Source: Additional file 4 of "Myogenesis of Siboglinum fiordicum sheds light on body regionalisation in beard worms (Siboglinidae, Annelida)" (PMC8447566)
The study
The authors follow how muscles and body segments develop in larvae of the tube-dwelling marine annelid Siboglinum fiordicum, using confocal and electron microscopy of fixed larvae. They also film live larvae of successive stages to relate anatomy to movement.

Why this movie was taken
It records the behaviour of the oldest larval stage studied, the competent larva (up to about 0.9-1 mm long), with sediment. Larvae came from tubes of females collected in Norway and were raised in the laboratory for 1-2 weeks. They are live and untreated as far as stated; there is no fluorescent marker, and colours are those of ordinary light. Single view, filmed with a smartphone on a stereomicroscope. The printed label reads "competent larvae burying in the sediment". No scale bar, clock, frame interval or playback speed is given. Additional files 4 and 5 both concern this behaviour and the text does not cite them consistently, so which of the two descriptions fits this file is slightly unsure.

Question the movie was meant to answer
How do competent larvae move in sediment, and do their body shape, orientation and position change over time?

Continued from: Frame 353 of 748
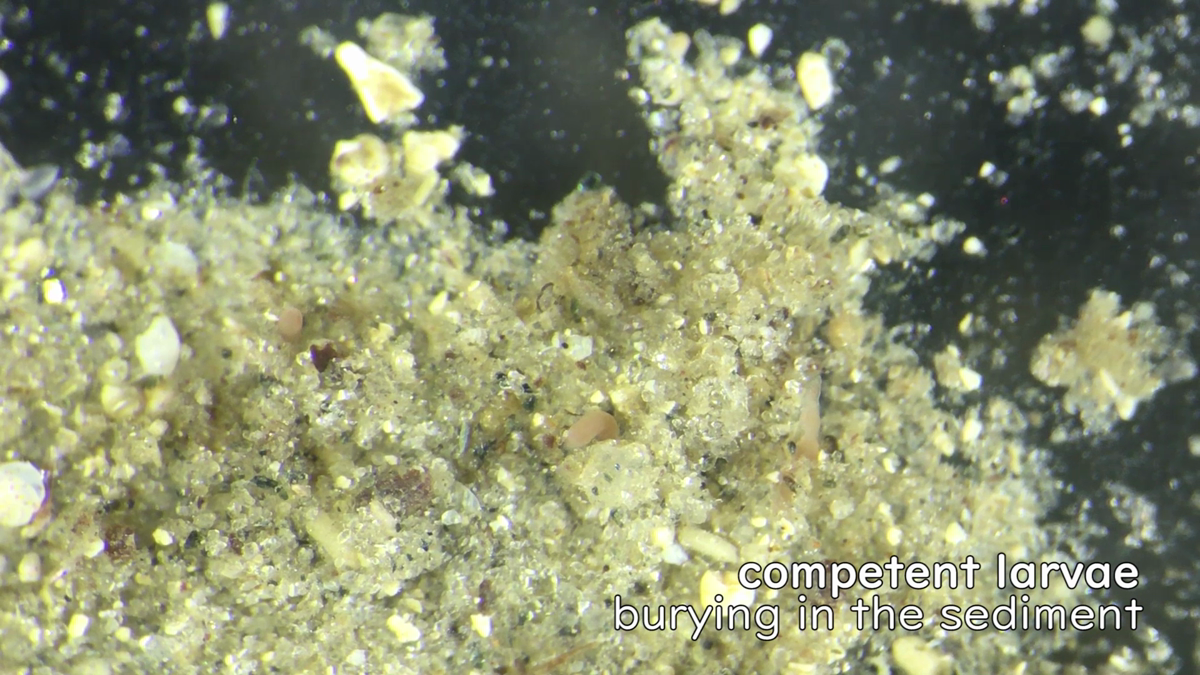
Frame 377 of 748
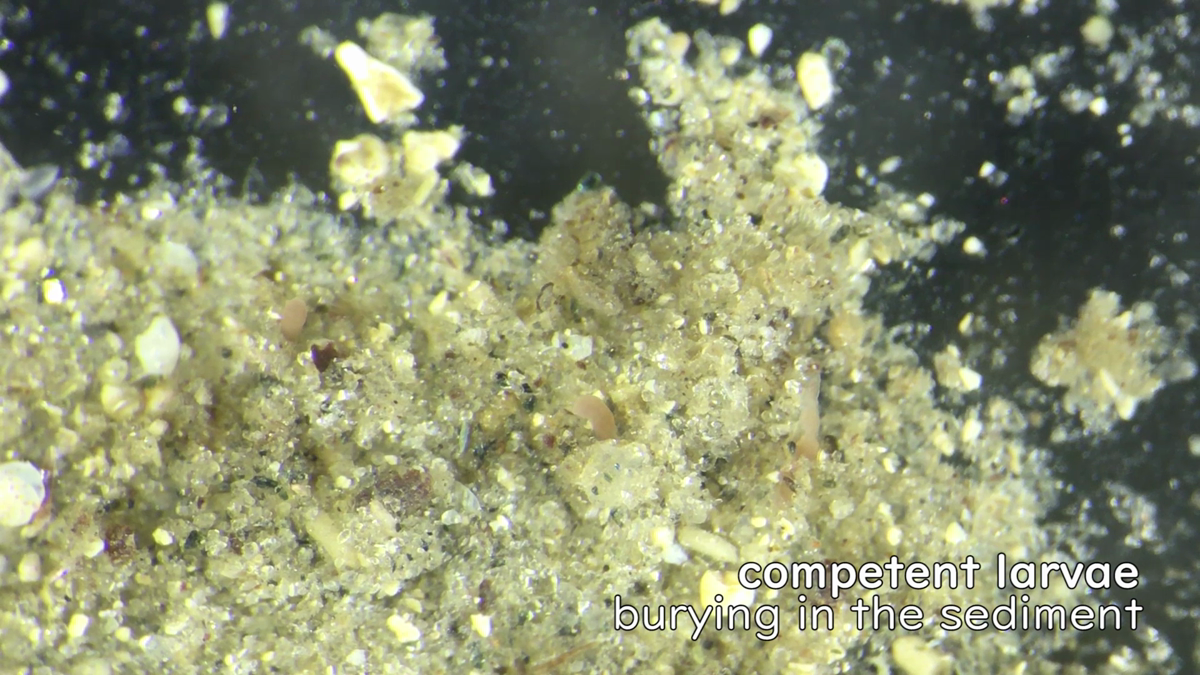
The central larva ends its slow gathering and re-extends. It first rounds up and tilts further upright beside the same clump, holds that compact shape for much of the interval, then quickly unfolds into a more slender crescent, with a pale tip pointing toward the left larva and the hollow facing away from the right-hand one. Longitudinal fibres on that inner side are probably still pulling while those elsewhere relax and are stretched. Part of the gain could be a tip swinging down from the viewer, since the knob just before may have been seen nearly end-on. The pale end's return shows it had been hidden or foreshortened, not lost into the grains.

The left larva soon exposes more body, lengthening into an oval that later tilts toward the central larva. Its earlier narrowing was thus at least largely reversible, which weakens the idea of trunk sliding in. The dark grain beside it moves slightly toward the central animal, beyond its earlier resting place, so this larva is still nudging its surroundings. The right larva holds still. Posture cycles around held bases, without demonstrated burial.

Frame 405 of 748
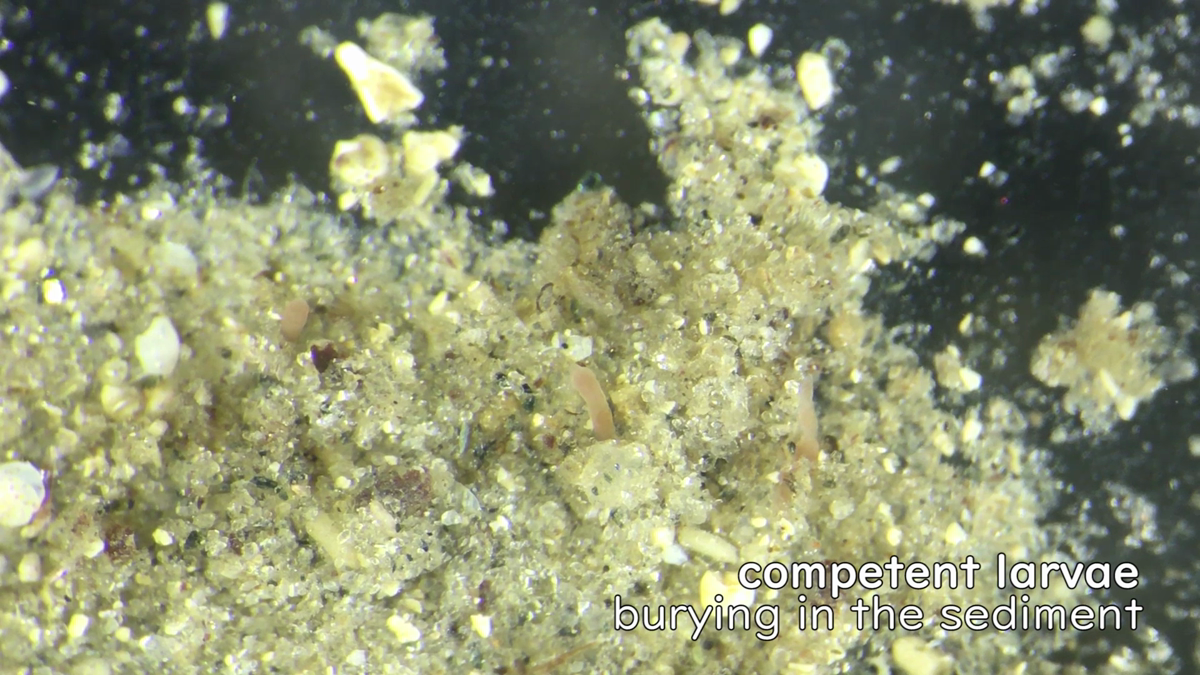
The central larva swings back out of its crescent into a long, nearly straight column. Most of the lift comes early: the free end rises off the grains, away from the clump. The body then gains only a little more length and holds its pose, leaning slightly toward the left larva with a faint curve near the tip. Longitudinal fibres on the formerly hollow side have probably relaxed while those on the opposite side pulled it straight. The exposed body is clearly longer but barely thinner, so circular squeezing alone is unlikely to explain the gain; a tip swinging into the plane of view, or trunk emerging from beside the clump, could add to it.

The base remains beside the same clump and the grains there stay put. This is close to the extended posture seen before the sideways bend, so the larva has completed a reversible bend, gather and re-extend cycle without visibly burying deeper. The left and right larvae change little.

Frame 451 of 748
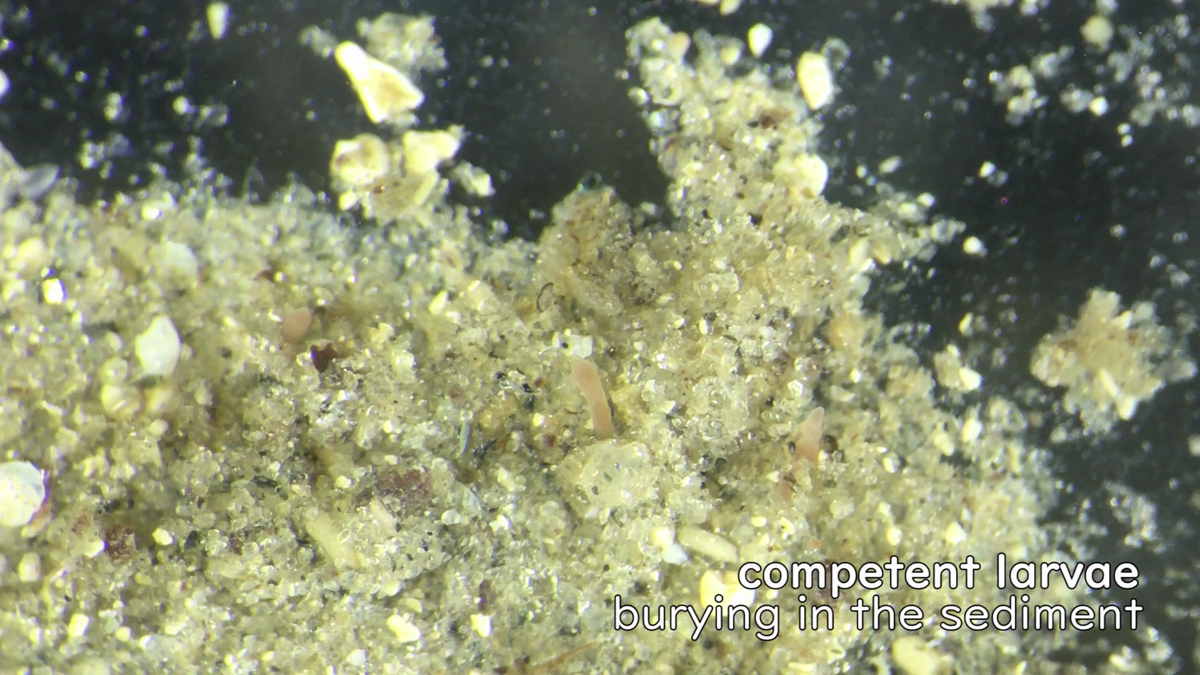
The right larva, nearly still until now apart from a brief flick of its tip, becomes the active one. It first slims and leans its tip slightly toward the central animal, then progressively draws its pale free end toward the hidden base, so the slender column becomes a short, bottle-shaped body with a narrow tip above a broader trunk. By the end the tip leans away from the central larva. Because the trunk broadens as the exposed body shortens, longitudinal contraction probably does much of the work, with slightly stronger pull on one side producing the lean. Tilt toward the viewer or some sliding among the grains could add to it.

The dark grains beside its base stay put, as would be expected if the hidden end is held. The bright grain that lay against its tip, however, follows outward by about a seventh of the trunk's width together with the grains just below it, either clinging to the body or easing into the space it leaves. This could be a pull toward a buried anchor, but the central larva's similar shortening proved reversible, so burial is not yet shown. The central larva keeps its extended posture, reaching out slightly further, and the left one tilts late, exposing a lower-lying oval.

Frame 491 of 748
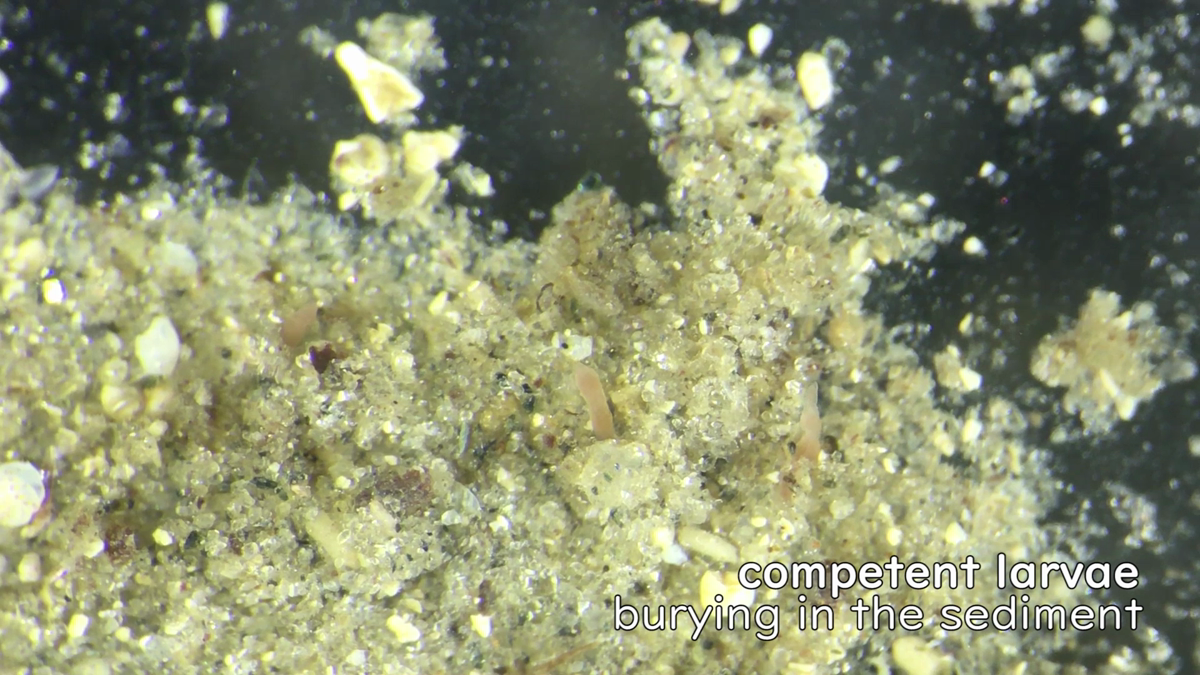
The right larva reverses its withdrawal. It first leans further away from the central larva while still short, then lengthens steadily along that lean and swings upright into a slender column with a narrow, pale tip. Longitudinal fibres on the side it leaned toward are probably relaxing. The exposed trunk narrows clearly as it lengthens, as a body of nearly constant volume must; circular muscle could squeeze it, but in slightly younger larvae of this species the posterior trunk has only longitudinal muscle (additional file 3), so relaxed, easily stretched fibres filled from the hidden part of the body may suffice. A tip swinging into the plane of view may add length.

The return shows that the earlier shortening was not lasting burial. The bright grain and its neighbours, drawn outward before, are carried a little further with the lean and then return as the tip comes back, so the exposed body moves these grains reversibly. The central larva draws its tip back slightly, leaving a blunter column beside the same clump. The left larva ends as a longer oval tilted toward the central animal and the open-water edge, and grains at its base shift slightly the other way.

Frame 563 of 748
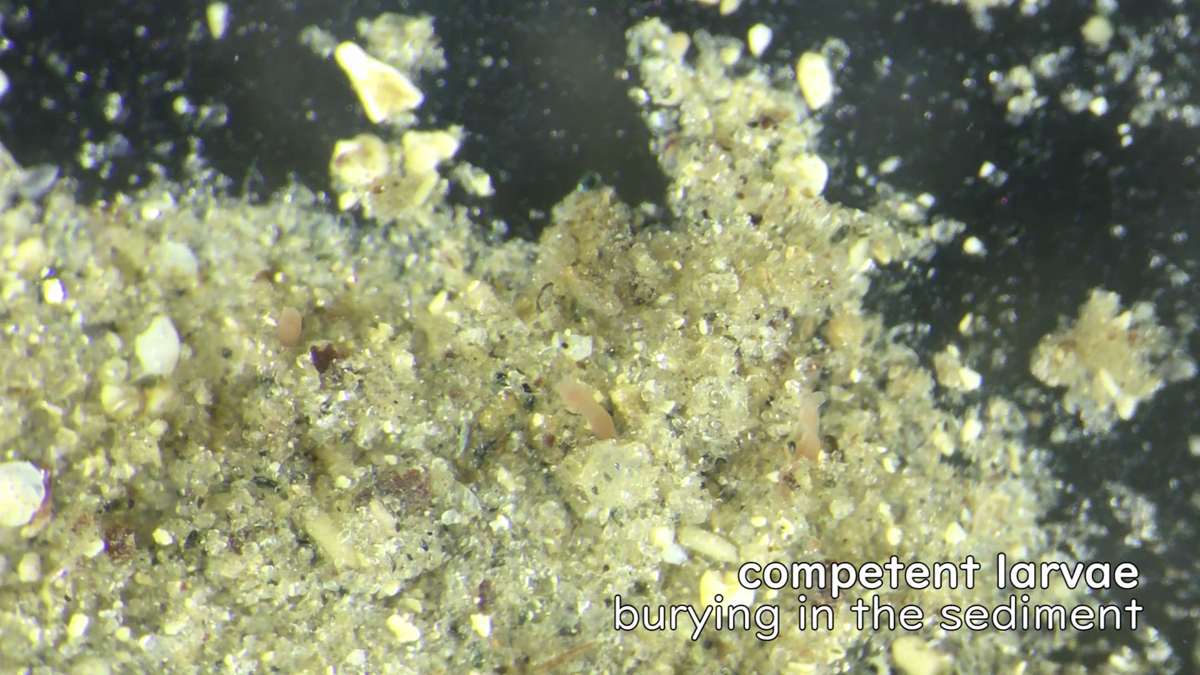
The central larva repeats its sideways bend. It holds its extended column for nearly the whole interval, then late and quickly swings its free end toward the left larva, while its base stays beside the same clump. The hollow again lies on the side facing away from the right-hand larva, so longitudinal muscle there is probably contracting against a held hidden end. The pale tip now slants low over the grains, without visible entry.

The left larva turns more upright by mid-interval, then shrinks late to a short, blunt oval. The right one bends only its pale tip, late and sharply, into a hook pointing away from the central larva, while the trunk below stays nearly straight and shortens a little. Such a local bend means longitudinal fibres can act in one stretch of the body alone.

The three animals change within a short part of the interval, the left and right ones slightly before the central one, unlike before. A shared stimulus is possible, but so is coincidence; the still grains away from the larvae argue against a current. Earlier withdrawals reversed, so lasting burial remains unproven.

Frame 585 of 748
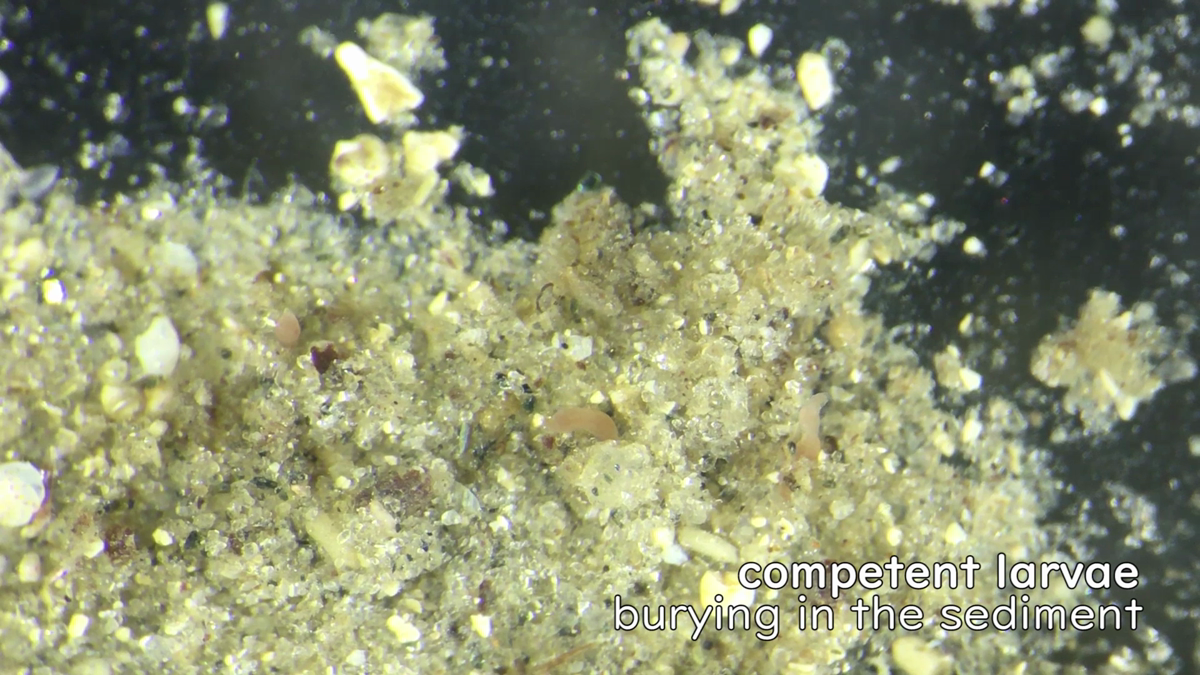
The central larva carries its second sideways bend further, at a fairly steady pace. Its free end swings down toward the left larva until the slanting body becomes a low arch along the edge of the clump, its base still beside that clump. The hollow faces the clump, so longitudinal muscle on that side is probably still shortening while the opposite fibres are stretched. The arch looks slightly thicker by the end, perhaps because some overall contraction is joining the bend.

This closely repeats the posture of its first bend, and the clump again gives way very slightly as the body comes down beside it. That suggests a recurring motor pattern rather than a random twitch. Other competent larvae twist the posterior body while the head burrows (additional file 5), so this may be the visible half of such an effort. The pale tip becomes harder to distinguish at the end, but the same thing happened before and it returned, so entry is not shown.

The right larva's tip hooks further away from the central animal, then starts to ease back, and the left one remains a short oval with a pale, pointed tip. The central larva has reoriented without measurable burial.

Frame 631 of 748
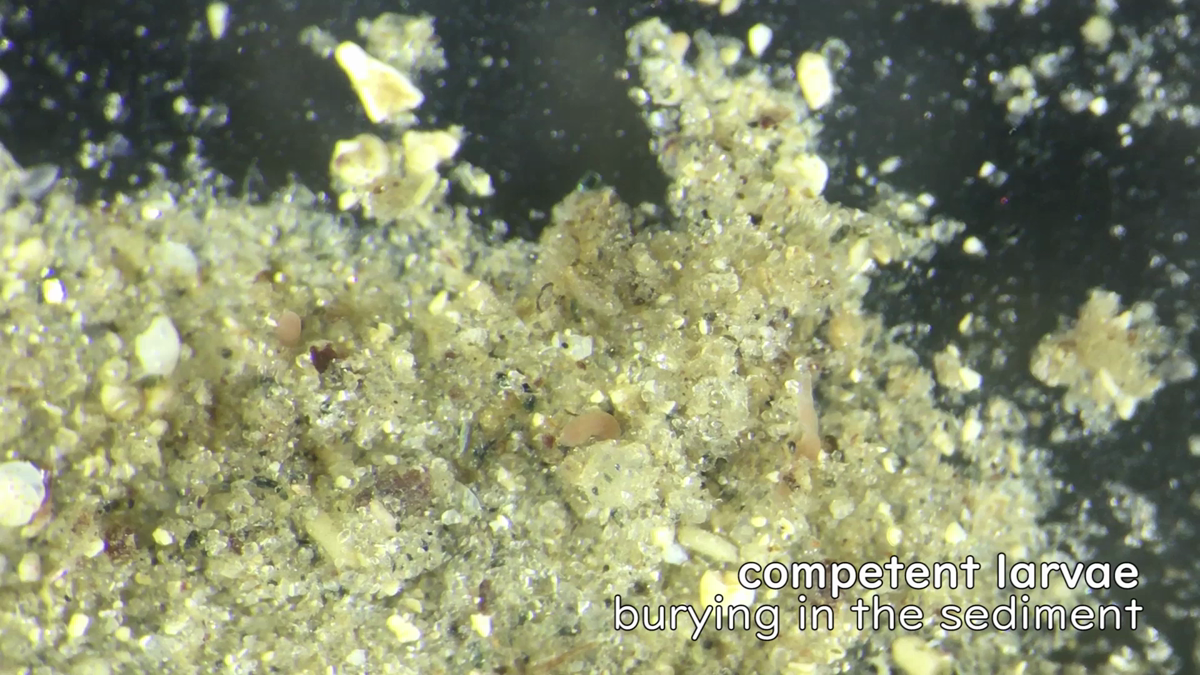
The central larva gathers itself after the bend, as it did in its first cycle. Over the first half its free end draws back toward the held base, and the low arch thickens into a plump, tilted bean beside the same clump, which then holds almost unchanged. Longitudinal contraction at nearly constant volume fits this combined shortening and thickening. The pale tip is no longer distinct, but it returned after the earlier gathering, so this could be tucking rather than entry.

The right larva does the opposite: early on it loses its hook away from the central animal, then lengthens into a slender, straight column and holds. Its trunk narrows as it extends, so its longitudinal fibres have probably relaxed and stretched; any part played by circular muscle is uncertain. Its pale tip now passes the bright grain and reaches a rounded one beyond it, perhaps touching it, without shifting either.

These opposite actions make a lasting shared stimulus less likely. The left larva becomes only slightly rounder. Bases stay where they were, so burial progress is still not visible.

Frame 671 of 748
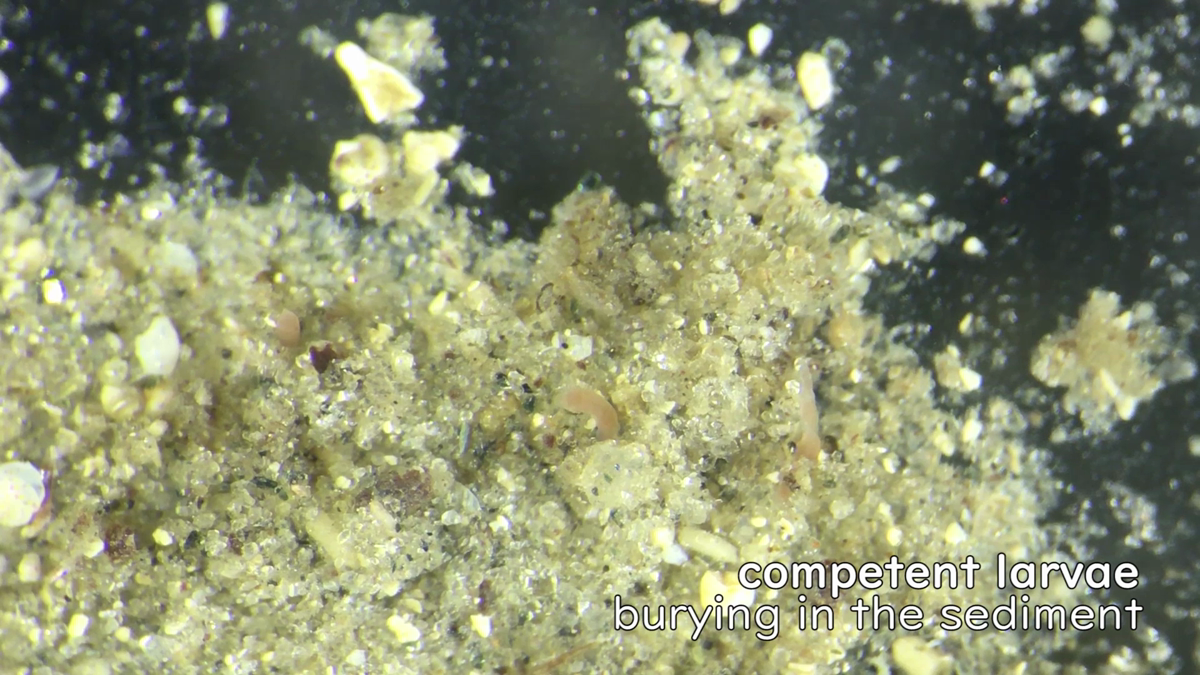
The central larva ends its second gathering and unfolds again, much as it did in its first cycle. It holds the plump bean for about the first third, then stretches low along the clump as its pale tip reappears, and finally lifts its trunk off the grains into a crescent whose tip points toward the left larva. The hollow again faces away from the right-hand larva, so longitudinal fibres on that side are probably still shortened while the others relax. The body is clearly more slender than the bean, as expected when relaxed fibres let a nearly constant volume lengthen, although a tip swinging out from under the trunk could also add visible length.

The pale tip's return shows that the larva had tucked or drawn it in, without lasting entry into the grains. At the base a greyer, more translucent stretch of body comes into view beside the clump, and the clump moves very slightly toward the rising trunk, so a little hidden body may have been uncovered or drawn out. This second bend, gather and unfold sequence strengthens the case for a recurring motor pattern around a held base.

The right larva keeps its slender, extended posture and the left one changes only slightly. The repeated cycle has still not produced measurable burial.

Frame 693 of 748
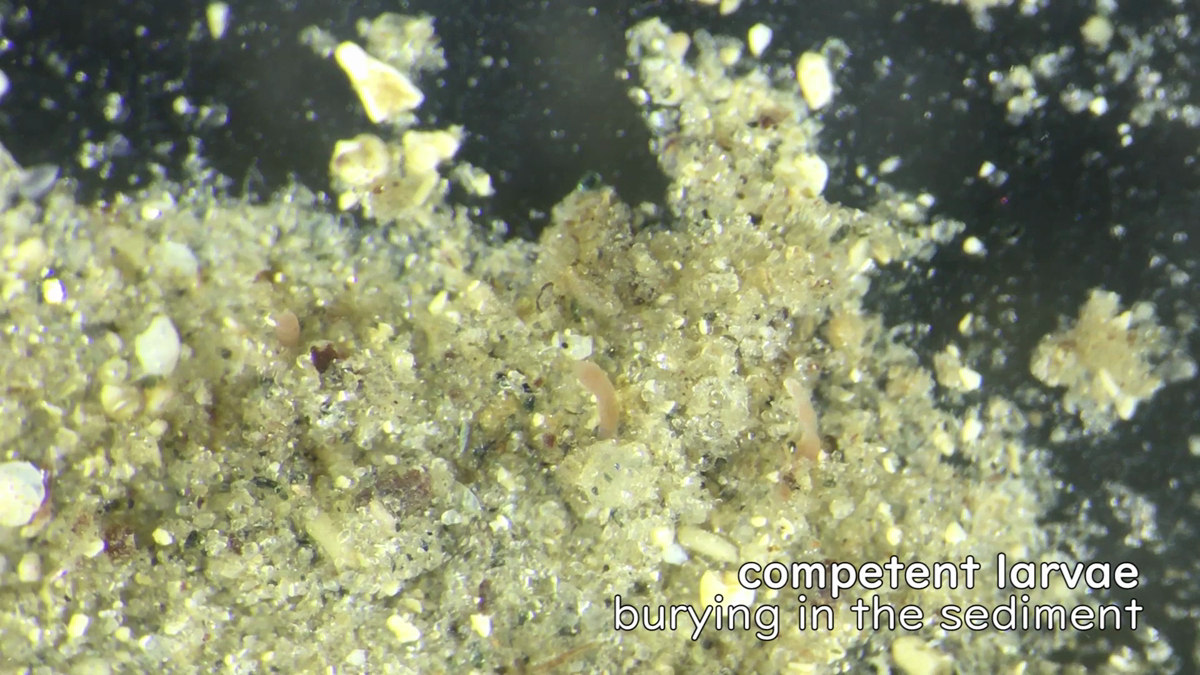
The central larva lifts out of its crescent into a more upright column, the same step that followed unfolding in its first cycle. This time the rise is gradual, spread over the whole interval: the free end swings up and away from the left larva, leaving a curve in the outer half, while the base stays beside the same clump. Longitudinal fibres on the hollow side are probably relaxing as those opposite pull the trunk straight. The trunk hardly thins, so this is mainly unbending. Two cycles now match through this stage, which supports a recurring motor pattern around a held base.

The right larva ends its long hold: late on, its pale tip draws back a little and bends toward the central animal, opposite to its recent hook, until it lies over the bright grain on that side. The larva can thus bend its posterior end to either side. Slight longitudinal contraction or tilt would explain the loss of length. The left larva barely changes, and neither movement shows burial progress.

